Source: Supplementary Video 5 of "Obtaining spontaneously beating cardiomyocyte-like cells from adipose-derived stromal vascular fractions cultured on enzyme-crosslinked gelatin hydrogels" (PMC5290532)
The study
The authors isolate stromal vascular fraction (SVF) cells, a mixed population, from the inguinal fat of 4-6-week-old Sprague-Dawley rats, culture them on gelatin hydrogels crosslinked with microbial transglutaminase in medium containing ascorbic acid, and test whether they take on features of heart muscle cells.

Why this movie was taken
It is part of the functional tests after about two weeks of differentiation culture. Live cells were loaded with the calcium indicator fluo-3/AM (green, brighter when free calcium rises) and filmed in Tyrode's solution containing 1.8 mM calcium on an inverted fluorescence microscope. The paper describes no electrical pacing and no drug for this recording. Both elongated and round cells are labelled by the dye. Single panel with black side borders; no clock or scale bar is printed. The methods give video recording at 25 frames/s, but the file contains many repeated frames, so its true timing is uncertain.

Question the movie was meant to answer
Does the calcium signal in these cells change over time without outside stimulation, and if so, in which cells and with what timing relative to one another?

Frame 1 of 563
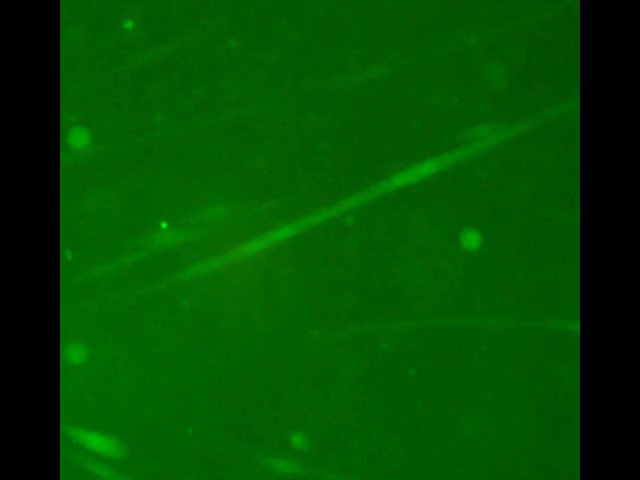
The culture is a mixed population of fat-derived stromal vascular cells after about two weeks on gelatin, and some have become long and thin, like muscle cells. One very elongated cell, or several joined end to end, crosses most of the field; its two brighter swellings are probably nuclear regions, where the cell is thicker and fluo-3 often collects. Fainter elongated cells lie roughly parallel to it, some out of focus, with shorter spindles and scattered round cells that may be loosely attached or undifferentiated.

In heart muscle, membrane depolarization opens L-type calcium channels, and the entering calcium triggers further release from the sarcoplasmic reticulum through ryanodine receptors. Calcium binds troponin to start contraction, then SERCA and the sodium-calcium exchanger clear it. With external calcium present and no pacing described, repeated transients here would imply an internal trigger, and shared timing would suggest coupling, for example through gap junctions. Skeletal-type myotubes can also fire spontaneously, so transients alone would not prove cardiac identity.

For now, the long cell is moderately and fairly evenly bright, with no local calcium front. Because fluo-3 brightness also depends on loading and thickness, this frame cannot show whether it is at rest or mid-transient; it serves as the reference.

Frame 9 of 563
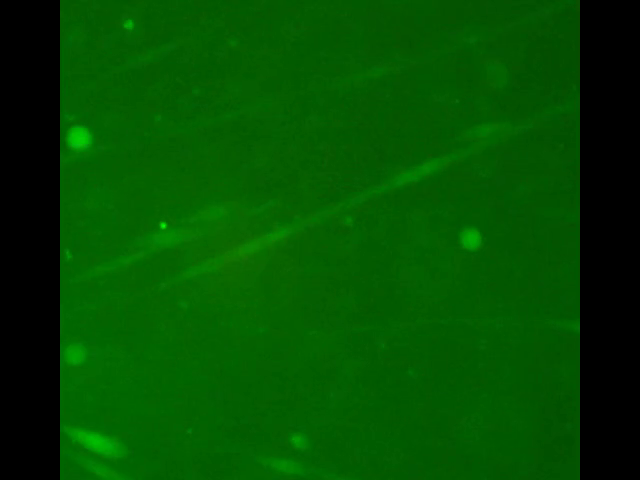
The long cell is returning toward rest after a calcium rise: its fluo-3 signal falls along its whole visible length, most clearly between the two swellings, with no front resolved. The opening frame therefore caught it with raised calcium, so it is not a resting reference. The thin, curved cell nearby fades in the same interval and almost disappears, while the bright spindles and the round cell beside the long one barely change, which argues against dimmer illumination or general bleaching.

SERCA and sodium-calcium exchange probably clear the calcium, though the frames cannot identify the route. The swellings stay brighter, probably because they are thicker or because nuclear calcium falls more slowly. The shared fall fits coupling, but one decline could be coincidence; repeated transients are needed.

A round cell at the far edge does the opposite: its fluo-3 signal rises by about 70 percent as the long cell's falls. It keeps its outline and position, so a focus change is unlikely, and this is probably a calcium rise of its own.

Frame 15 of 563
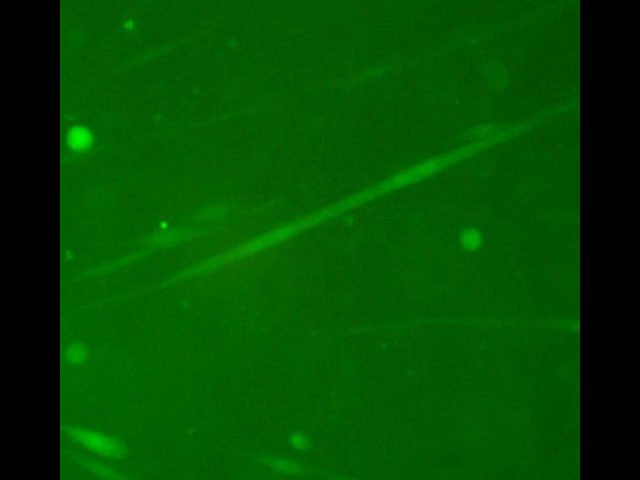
The long cell fires a new calcium transient. Its fluo-3 signal roughly doubles and returns to the level of the opening frame along the whole visible length, including the thin tail that had been almost lost. The segment between the two swellings gains most in proportion, nearly threefold, while the swellings gain less than twofold. That is expected if they are nuclear regions, because in rat heart cells nuclear calcium lags the cytoplasm and falls more slowly (PMC6373492).

The file renews its image only about every seven frames, and the whole rise falls between one image and the next. Its onset cannot be followed, and a wave travelling along the cell could have passed unseen. An action potential opening channels along the membrane, with store release amplifying the entry, is probable but not shown.

The thin curved cell brightens at the same image, so the two have now fallen and risen together, which strengthens the case for coupling or a common trigger, though no junction is visible. The bright spindles barely change. The round cell at the far edge keeps rising to more than twice its opening level. Its rise began while the long cell was low, so it runs on a slower course. With no pacing described, the repeat suggests spontaneous activity, though not specifically cardiac.

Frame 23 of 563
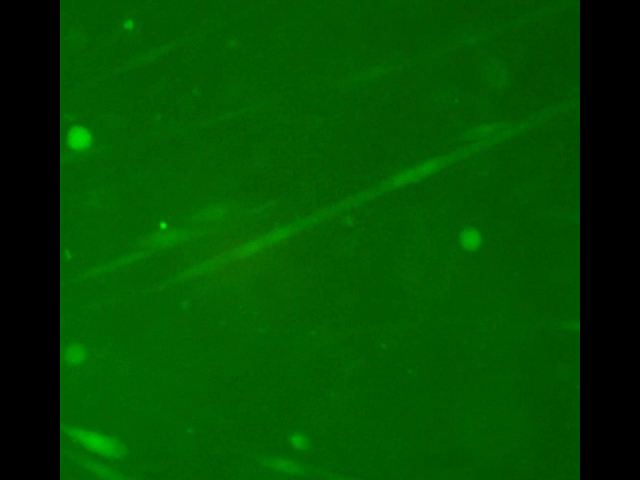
The long cell clears calcium again: its fluo-3 signal falls along its whole visible length, leaving the presumed nuclear swellings standing out from a dim cytoplasm. It has not come down as far as in its last low and stays about a third brighter, so it may not have reached rest: this image could lie on the falling or the next rising flank. SERCA probably refills the store while the exchanger removes the calcium that entered. One new image in this interval gives no decay time.

The thin curved cell fades at the same image until only its brighter end at the field edge remains. Two shared falls and one shared rise make chance less likely, though they do not separate coupling from a common trigger.

The small spindle lying against the long cell holds its signal, as do the bright spindles and most round cells. Closeness alone therefore does not recruit a cell; the spindle may lack excitability or functional junctions. The round cell at the far edge has passed its peak and lost about a fifth of its signal, but is still well above its opening level. It clears calcium more slowly than the long cell.

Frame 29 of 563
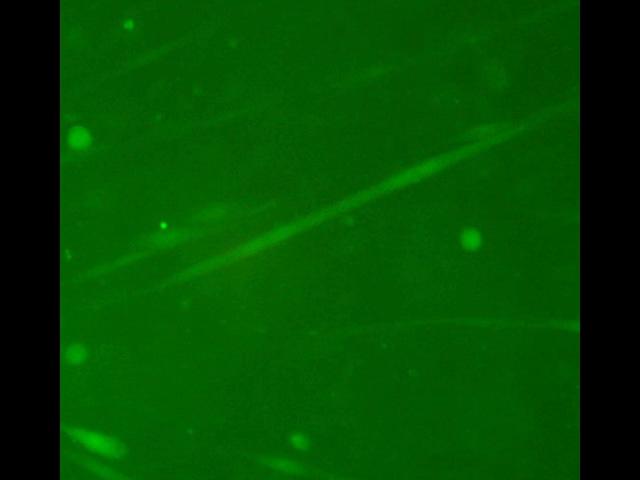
The long cell's calcium rises again, soon after its last fall, so its store has recovered enough for another release. Fluo-3 signal rises along its whole visible length, by about half in the cytoplasm between the presumed nuclear swellings and much less in the swellings themselves. It reaches only about four fifths of the level seen at frame 15, either because the store is partly refilled or because this image falls on a flank of the transient. High-calcium states near frames 1, 15 and 29 suggest a rhythm of about 14 frames. That is only two distinct images per cycle, so the true rate could differ. A regular internal trigger, such as slow depolarization to threshold or cyclic store release, is probable.

The thin curved cell reappears along its length at the same image, its second shared rise, which further favours coupling or a common trigger. The spindle lying against the long cell does not join.

The round cell at the far edge goes on dimming and nears its opening level. It peaked with the long cell at frame 15, then declined straight through the long cell's fall and new rise. One round-cell transient thus spans about two long-cell cycles, which could mean a slower rhythm of its own or a response to every second beat.

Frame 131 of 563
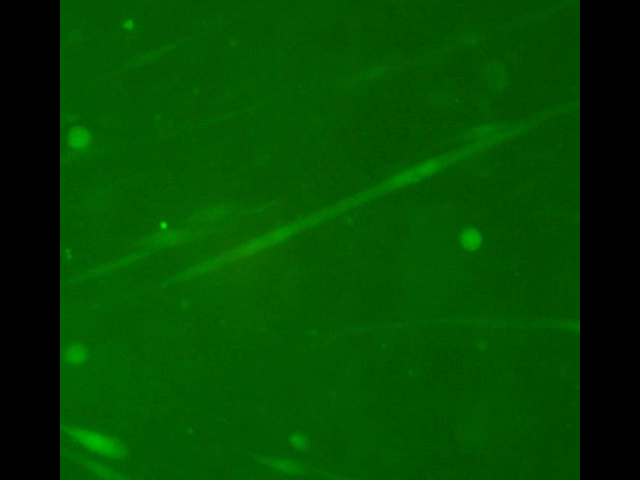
The round cell at the field edge fires repeatedly. Its fluo-3 signal more than doubles near frames 51, 80 and 109 and returns each time to nearly the same low level, where it is again now. The cell keeps nearly the same outline and position, so these are calcium transients, about 29 frames apart. Round shape therefore does not mean inactivity here. The trigger could be membrane excitation or IP3-driven store release; the dye cannot distinguish them. The other round cells stay steady.

The long cell is still cycling with full swings through most of the interval, then varies less around an intermediate level, where it is now. At about two images per cycle, its rhythm lies close to the sampling limit, so successive images can fall on the flanks of transients and hide their full size. Weaker release is possible but not required. Each of the three round-cell peaks falls on an image where the long cell is high, so one round-cell beat to two long-cell beats is a real possibility.

The thin curved cell rises and falls with the long cell near the end of the interval, yet it hardly changes near frames 58 to 73 while the long cell swings fully. Their pairing is therefore loose, which weakens the case for tight coupling.

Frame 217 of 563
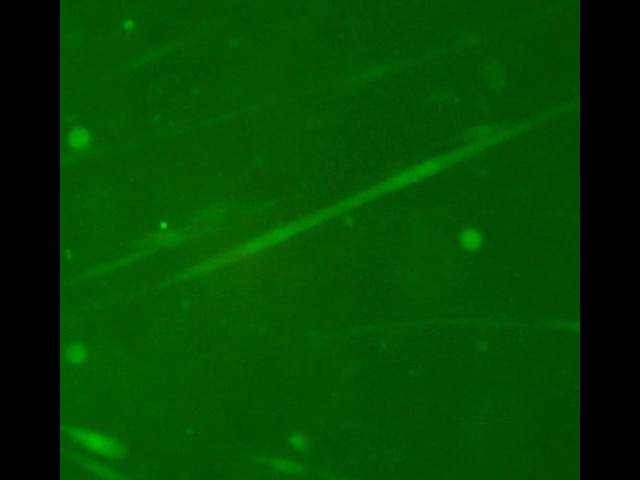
A second round cell, farther along the same edge and steady until now, fires a single calcium transient near frame 152. Its fluo-3 signal more than doubles, is mostly cleared by the next image and is back at rest by the one after. Nothing obvious changes in the long cell at that moment, so this looks like a rare, independent release.

The long cell regains full swings and alternates between high and low images, about 14 frames from high to high. Peaks and troughs become similar, so its store is still refilled between releases, probably by SERCA, and resting calcium is not obviously climbing. The thin curved cell does not stay with it: near frames 174 to 196 it is brighter when the long cell is low, then it falls back into step. Two similar but separate rhythms explain that slip better than tight coupling.

The first round cell runs more slowly, peaking near frames 145, 174 and 203. It rises while the long cell rests, peaks during one of its transients, then dims and is low during the next. Each of its cycles again spans two of the long cell's. Such a stable ratio fits a response to every second beat, but two independent rhythms of similar ratio could look the same over so few cycles. The bright spindles stay nearly steady.

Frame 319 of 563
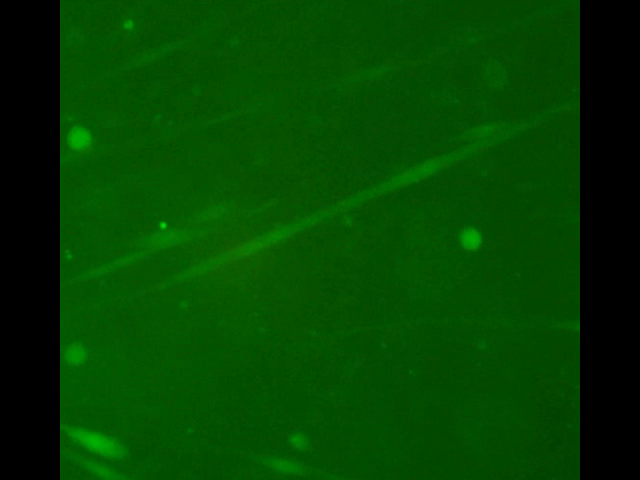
The second round cell fires twice in close succession, near frames 274 and 290. Each time its fluo-3 signal more than doubles, it falls far between the two, and it is back at rest by about frame 304. It had stayed quiet through the earlier part of this interval, so its release is sporadic rather than rhythmic.

The long cell is still firing spontaneously at about the same pace. Its high and low images differ about twofold until frame 254 and less after that, probably because successive images now fall on the flanks of its transients. It is now at the low end of this narrower range.

The thin curved cell keeps looser time. It is clear in some of the long cell's lows, fainter during one of its highs, and now fades with it. This argues against tight coupling and suggests a variable delay or separate pacemakers, though its signal is weak.

The first round cell keeps a fairly regular beat, with peaks near frames 232, 254, 282 and 304 to 311. Through frame 282 its peaks coincide with long-cell highs, so a response to every second beat remains possible. The bright spindle at the field corner loses about a quarter of its signal near frames 274 and 304 and regains most of it by the next image, so it too may change its calcium.

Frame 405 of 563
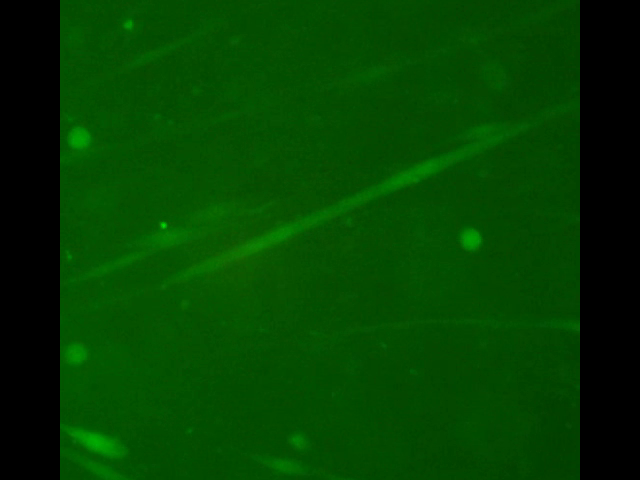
The second round cell fires again near frame 347. Its fluo-3 signal nearly doubles, stays high for two distinct images and is close to rest by frame 362. It shows no regular beat, unlike its neighbour along the edge.

The long cell's recorded swing shrinks until it hardly varies near frames 333 to 369, then widens again. Its level in this stretch lies midway between its earlier highs and lows. That is what a continuing rhythm gives when successive images fall on opposite flanks of each transient. A real, temporary weakening cannot be excluded, but there is no lasting rundown and no climb that would suggest overload.

The thin curved cell tends to move opposite to the long cell in that stretch and rises and falls with it only near the end, so the two again drift in and out of step. Separate rhythms of similar period, or weak coupling, fit this best.

The first round cell peaks near frames 333, 362 and 384 to 391, slightly faster than before. At frame 333 its peak meets the long cell below its mean rather than at a high, so the earlier one-to-two alignment is slipping and independence gains support. Its last rise looks like a plateau only because two images straddle the peak. The bright spindle at the corner dims and recovers again.

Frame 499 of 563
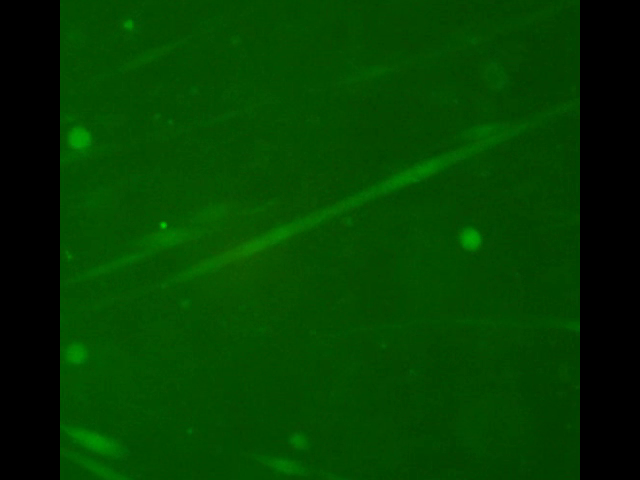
The bright spindle at the field corner changes state. Its fluo-3 signal dims and recovers earlier in the interval, then falls by about a third between frames 470 and 485 and stays low. The second round cell nearby holds steady, so this is not a general loss of light. The spindle may have shut down a sustained calcium entry or release, but slight withdrawal, focus change or dye loss within it could look the same.

The long cell still fires at its earlier pace. Its recorded swing is wide again near frames 413 to 449 and narrows toward the end, as expected when sampling slips along its transients; there is no obvious overload.

The thin curved cell again drifts. It is clear while the long cell is low near frame 413 and dims as the long cell rises, then joins it near frame 449 and later slips again. Separate pacemakers or weak coupling seem more likely than a shared trigger, though its signal is faint.

The first round cell peaks near frames 413, 433 to 441, 463 and 485. The long cell is low at the first of these and high at the third, so the one-to-two alignment seen earlier no longer holds. This strengthens the case for an independent oscillator that has become slightly faster.

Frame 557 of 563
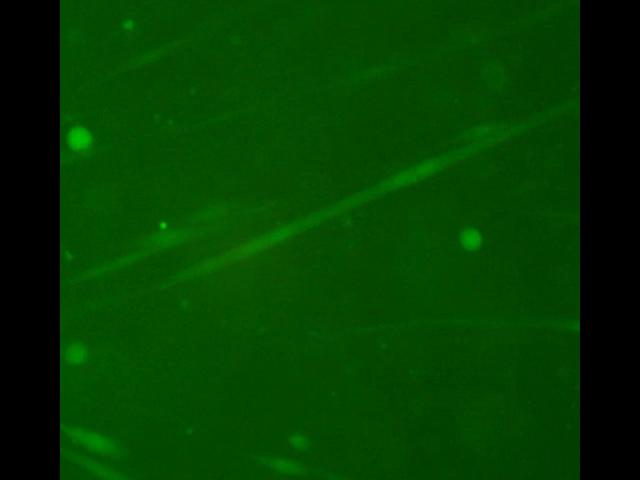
The round cell at the far edge keeps beating, now somewhat faster. Its calcium peaks near frames 514 and 535, about 21 frames apart, falls to the same low level after each, and is rising again now. Its intervals have shortened gradually from about 30 frames at the start, so it behaves as a fairly regular oscillator that speeds up rather than an erratic one. One peak meets a long-cell high and the next a long-cell low, so it is not following the long cell's beat here. Spontaneous depolarization or IP3-driven release could drive it.

The long cell keeps its roughly 14-frame rhythm and is now partly raised, its presumed nuclear swellings distinct; this sample probably catches the flank of a transient rather than a weaker release. The thin curved cell is faint at one long-cell high but clearer during one low, which weakens tight coupling further. The second round cell stays quiet, and the bright spindle at the corner remains dim.

Overall, with no stimulation described, elongated cells and two round cells raise and clear calcium without one shared beat. That shows spontaneous activity, not cardiac identity or contraction.

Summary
This mixed culture, about two weeks into differentiation, contains cells that repeatedly raise and clear free calcium without described stimulation. The long cell is high at frame 1, low at 9, high at 15, low at 23 and high at 29, and still cycles in the last frames. Its rise appears along its whole visible length, so membrane excitation amplified by store release is probable; SERCA and sodium-calcium exchange probably restore rest. The thin curved cell drifts in and out of step with it: together at frames 1 to 29, opposite near 174 to 196 and 333 to 369.

The round cell crossed by the kymograph peaks 20 times from frame 15 to frame 535, about 27 frames apart on average, quickening from about 31 frames to about 25. A second round cell on the same edge fires only near frames 152, 274, 290 and 347. The bright corner spindle dims briefly several times and lastingly from about frame 478.

The file holds only 75 distinct images, renewed about every 7 frames. The long cell's 14-frame rhythm spans two of them, so it may be aliased, and its shrinking and widening swings (narrow near 333 to 369) are probably sampling effects.

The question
Partly answered. Calcium changes repeatedly with no stimulation described, in the long cell, the thin curved cell and two round cells. The round cell beside the long cell has no beats, only a slow drift, so lamp flicker does not explain this.

The cells do not share one beat. Until about frame 282 the rhythmic round cell keeps close to one beat per two long-cell beats, with ten successive peaks at long-cell highs. Later it quickens and that relation disappears (peaks at 413 and 535 meet long-cell lows). Independence is therefore more likely than lasting coupling, though transient coupling remains possible. True rates, delays and wave spread stay unresolved. Neither cardiac identity nor contraction is shown.

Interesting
First, two round cells raise calcium without elongating, one rhythmically and one sporadically. In mouse fat-derived stromal vascular cultures, round cells near day 14 already show calcium oscillations, express sarcomere, gap-junction and pacemaker genes, and later elongate and beat (PMC7810870). The rhythmic cell could be such a progenitor, or a non-muscle cell using IP3-driven release. I am confident both are active, but not of their type. Voltage imaging, L-type channel, ryanodine and IP3 receptor blockers, then staining the same cells for troponin and stromal markers, would separate these.

Second, the thin curved cell slips against the long cell. Similar separate pacemakers, or weak coupling, could explain this; I am moderately sure of the slips but not of the true periods, because sampling is sparse. Faster imaging, a gap-junction blocker, dye transfer and stimulation of one cell would test it.

Third, the small spindle against the long cell shows no matching transients, so contact alone seems insufficient for recruitment. It may lack junctions or excitability, or lie at another depth. I am moderately sure it is unresponsive. Confocal imaging, connexin-43 staining and direct depolarization would distinguish these.

